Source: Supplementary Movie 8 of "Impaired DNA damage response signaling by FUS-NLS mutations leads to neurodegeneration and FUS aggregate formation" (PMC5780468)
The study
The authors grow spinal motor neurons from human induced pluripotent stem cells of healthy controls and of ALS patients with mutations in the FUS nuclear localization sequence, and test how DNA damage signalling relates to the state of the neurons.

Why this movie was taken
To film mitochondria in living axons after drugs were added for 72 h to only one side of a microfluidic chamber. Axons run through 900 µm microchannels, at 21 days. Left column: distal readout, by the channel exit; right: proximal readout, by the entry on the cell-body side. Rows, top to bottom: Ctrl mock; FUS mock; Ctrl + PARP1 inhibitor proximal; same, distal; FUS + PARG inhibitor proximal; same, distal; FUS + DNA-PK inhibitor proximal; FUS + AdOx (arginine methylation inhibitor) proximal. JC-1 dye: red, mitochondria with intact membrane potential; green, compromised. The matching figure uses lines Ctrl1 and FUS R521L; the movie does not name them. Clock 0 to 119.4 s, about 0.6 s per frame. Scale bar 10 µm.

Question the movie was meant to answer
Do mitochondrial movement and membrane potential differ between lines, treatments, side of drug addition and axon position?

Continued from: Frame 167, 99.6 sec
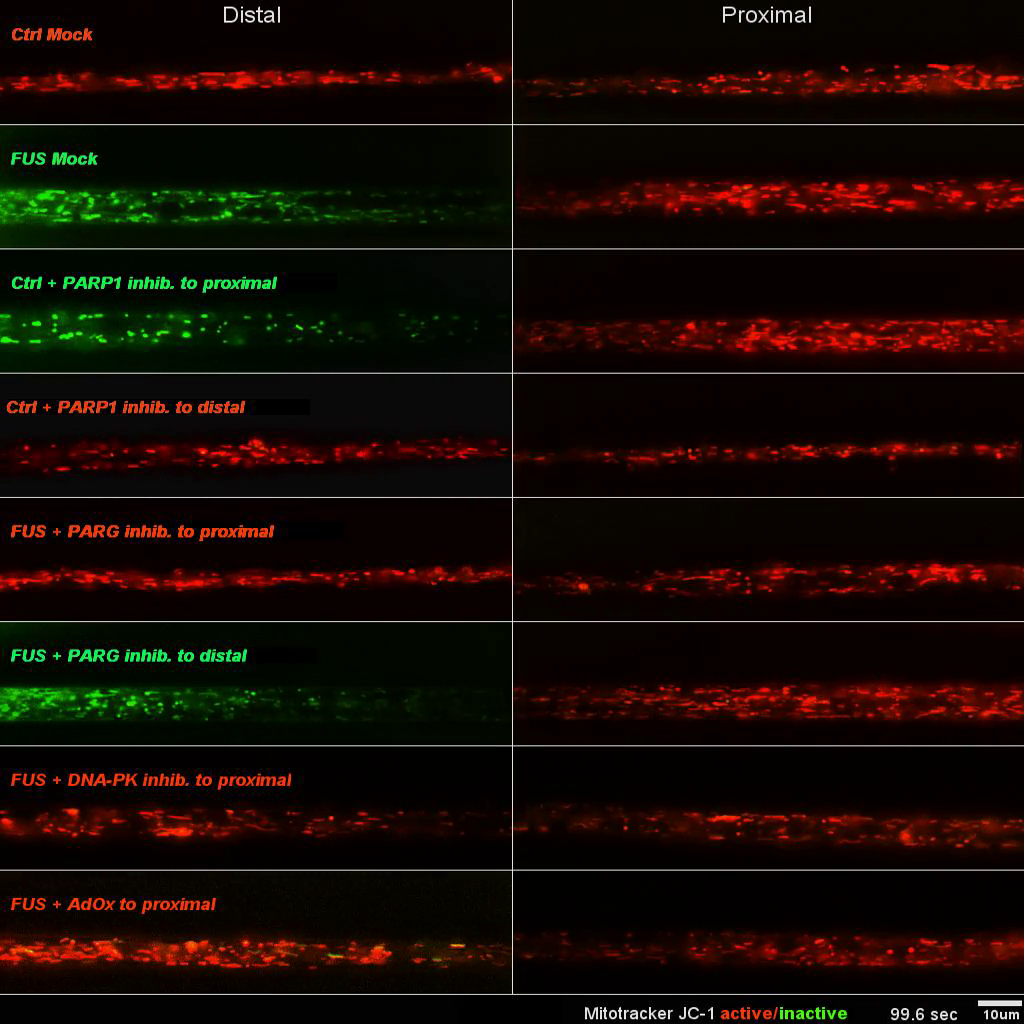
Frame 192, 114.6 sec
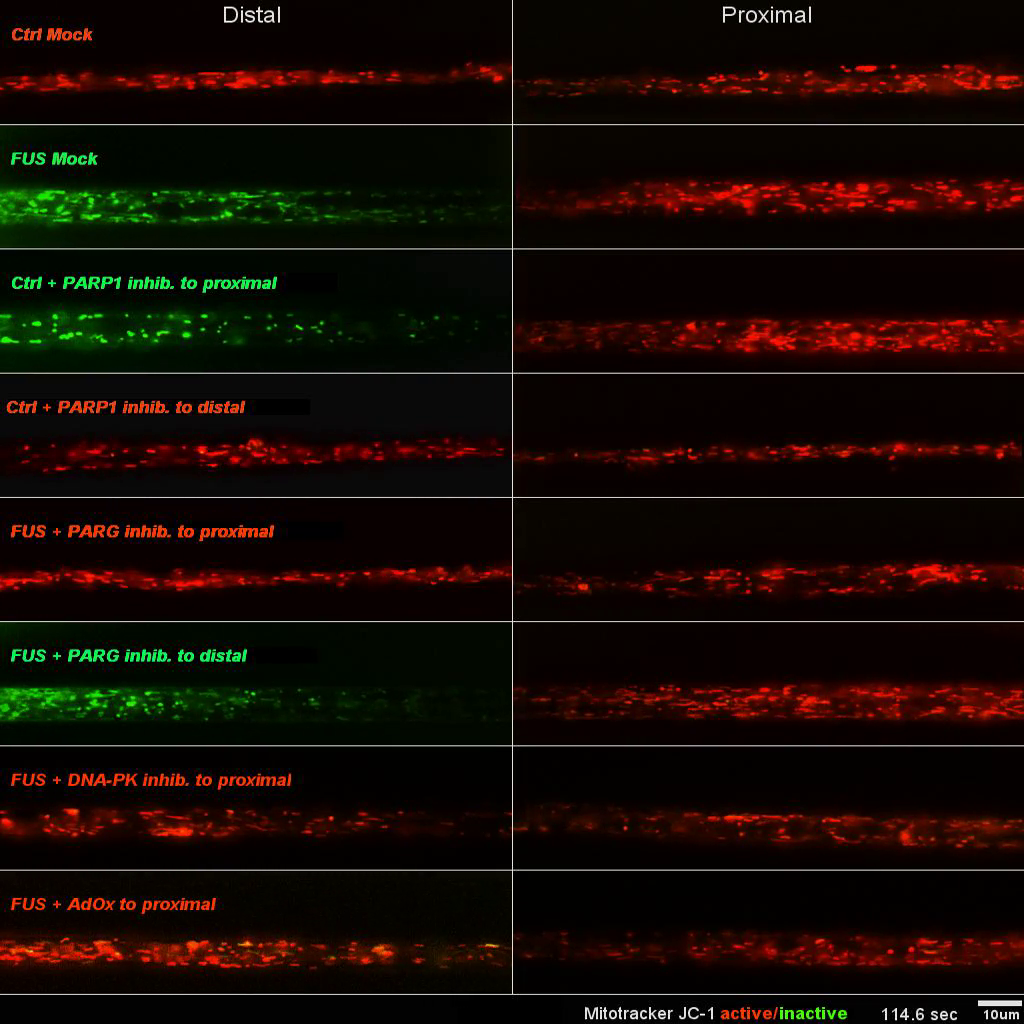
The mixed-signal mitochondrion in the AdOx-treated FUS axons slows but does not turn back. It moves about 8 µm further toward the soma in the sparse end of the distal bundle, averaging near 0.5 µm/s, less than half its earlier running speed. No large cluster lies beside it, so crowding is a less general explanation for its slow phases; intermittent motor engagement or opposition between kinesin and dynein would fit. The persistent mixed JC-1 signal gives no sign that a further loss of potential slowed it. Meanwhile the monomer-rich mitochondrion heading for the axon end covers about 20 µm at 1.4 µm/s, so ATP in this bundle still supports fast kinesin-type runs of poorly polarised mitochondria.

Control axons send a single long polarised mitochondrion anterograde along the edge of the proximal bundle, about 16 µm at 1.1 µm/s, past neighbours that stay docked. The three depolarised distal bundles keep almost the same pattern, while their proximal counterparts remain polarised. Over nearly two minutes, stalling and depolarisation thus largely stay together distally, but the movie cannot show which causes the other.

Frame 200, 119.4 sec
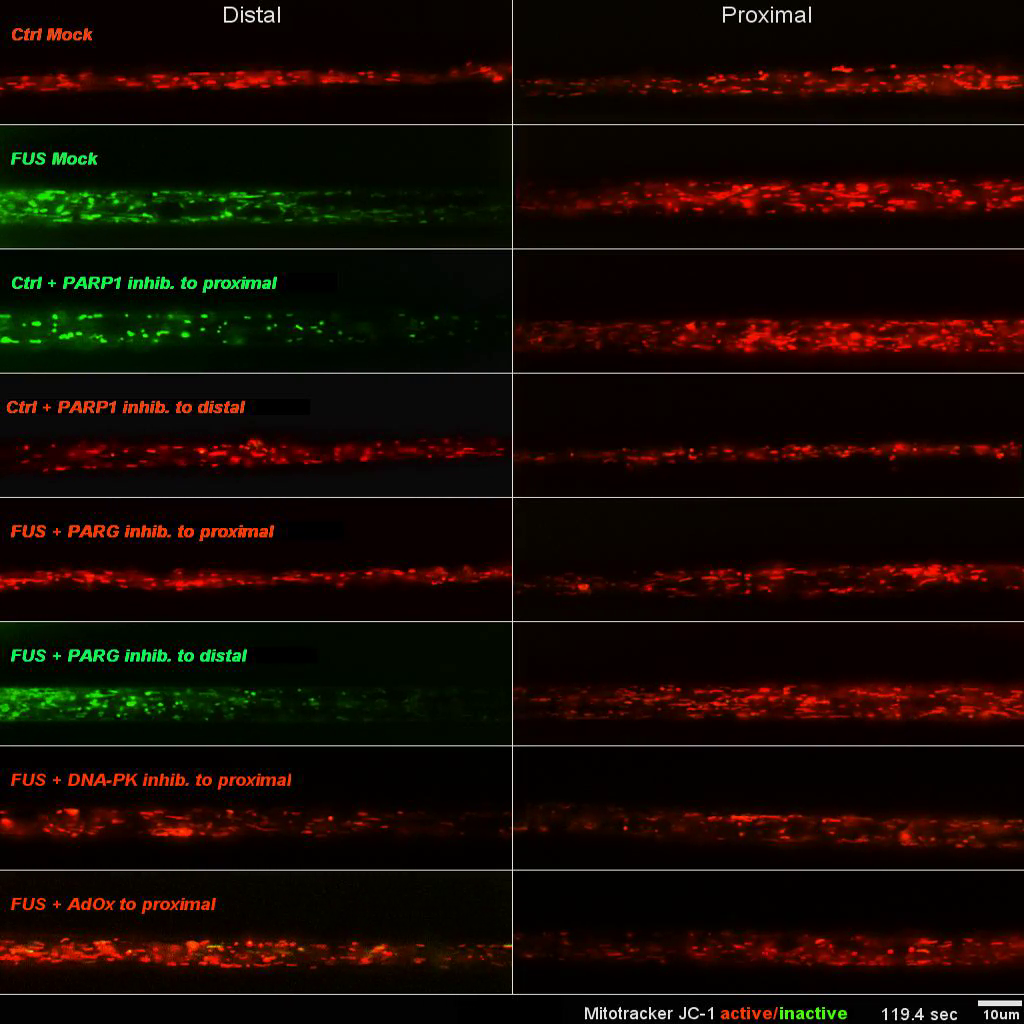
The mixed-signal mitochondrion in the AdOx-treated FUS axons reaches the soma-side edge of the imaged distal bundle and is leaving it at 119.4 s, with only part of the rod still in view. It speeds up again, to about 1 µm/s, so its slow phase was brief. It has crossed nearly the whole imaged bundle, more than 100 µm, without reversing since it appeared near 5 s, which is the behaviour of a committed retrograde cargo. The monomer-rich mitochondrion still runs the other way, toward the axon end.

In untreated controls, the long mitochondrion travelling along the proximal bundle's edge moves about 5 µm further toward the distal axon and overlaps a pair of docked mitochondria; whether they touch or fuse cannot be told. The three depolarised distal bundles remain nearly fixed and their proximal counterparts polarised. The distal defect is thus stable throughout filming, and its dependence on soma-side dosing supports a somatic origin without identifying the signal that reaches the axon.

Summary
Motor neurons sustain distal mitochondria from the soma, through motor transport and supply of nuclear-encoded proteins. At 0 s, proximal bundles in every condition hold polarised, JC-1-aggregating mitochondria. Distal bundles are depolarised in untreated FUS axons, controls given PARP1 inhibitor at the soma, and FUS axons given PARG inhibitor distally. These states persist to 119.4 s, so the defect predates filming. From the start, every polarised bundle, proximal or distal, carries some mitochondria in long runs, mostly up to about 1–1.5 µm/s, past a docked majority and in both directions. Depolarised distal mitochondria hold their places, except for one faint mitochondrion in untreated FUS axons that moves about 16 µm toward the soma between about 45 and 90 s. In the distal AdOx-treated FUS axons, a mixed-signal mitochondrion appears near 5 s and travels more than 100 µm retrograde, pausing for about 8 s, until it reaches the edge of view at 119.4 s; monomer-rich mitochondria run the opposite way. The dependence on dosing side suggests that the soma, probably through nuclear PARP-dependent repair and FUS localisation, governs distal mitochondrial health. That mechanism comes from other work and was not imaged here.

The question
Yes for these bundles. Membrane potential differs by axon position, line, treatment and dosing side, as the 0 s and 119.4 s frames show. Proximal potential is preserved throughout. Distal potential is lost in untreated FUS axons and in controls dosed with PARP1 inhibitor at the soma but not distally; it is preserved in FUS axons dosed with PARG inhibitor at the soma but not distally. Soma-side DNA-PK inhibitor or AdOx also accompanies polarised distal mitochondria. Movement follows potential: displacements of at least 6 µm number roughly 20–40 in each polarised distal bundle over two minutes but at most three in each depolarised one, none faster than about 0.4 µm/s. Crowding makes these counts approximate. Proximally, all conditions transport mitochondria. The same laboratory's tracking of more cultures agrees for the PARP1 and PARG inhibitors (PMC6233479). One bundle per condition gives no replication here, DNA-PK inhibitor and AdOx lack distal-dosing comparisons, and AdOx inhibits methyltransferases generally (PMC9406313).

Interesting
First, poorly polarised mitochondria in AdOx-treated FUS axons run fast both ways: a mixed-signal one toward the soma at about 1.2 µm/s (5–119.4 s) and a mostly monomeric one toward the axon end at 1.4 µm/s (94–119.4 s). Partial depolarisation therefore permits both dynein- and kinesin-type transport, and does not by itself select mitochondria for return. I am confident of movement and direction, less so of how far potential has fallen. TMRM with LC3 and LAMP1 markers would test whether either is an autophagic cargo.

Second, distal mitochondria in controls given PARP1 inhibitor at the soma are rounder than in untreated FUS axons (median aspect ratio about 1.7 against 2.5, some 30 each at 0–5.4 s). Those in FUS axons given PARG inhibitor distally are nearly as round (1.8), so shape may not separate PARP1 loss from the FUS defect. Confidence is low with one bundle each. Morphometry with a potential-independent marker and Drp1 inhibition would help.

Third, monomeric JC-1 signal fades several-fold toward the soma side within depolarised distal bundles. A graded, dying-back defect is possible, but proximal bundles likewise dim away from their channel opening, so dye access or illumination is the simpler explanation. Ratiometric TMRM imaging along the whole channel would distinguish these.

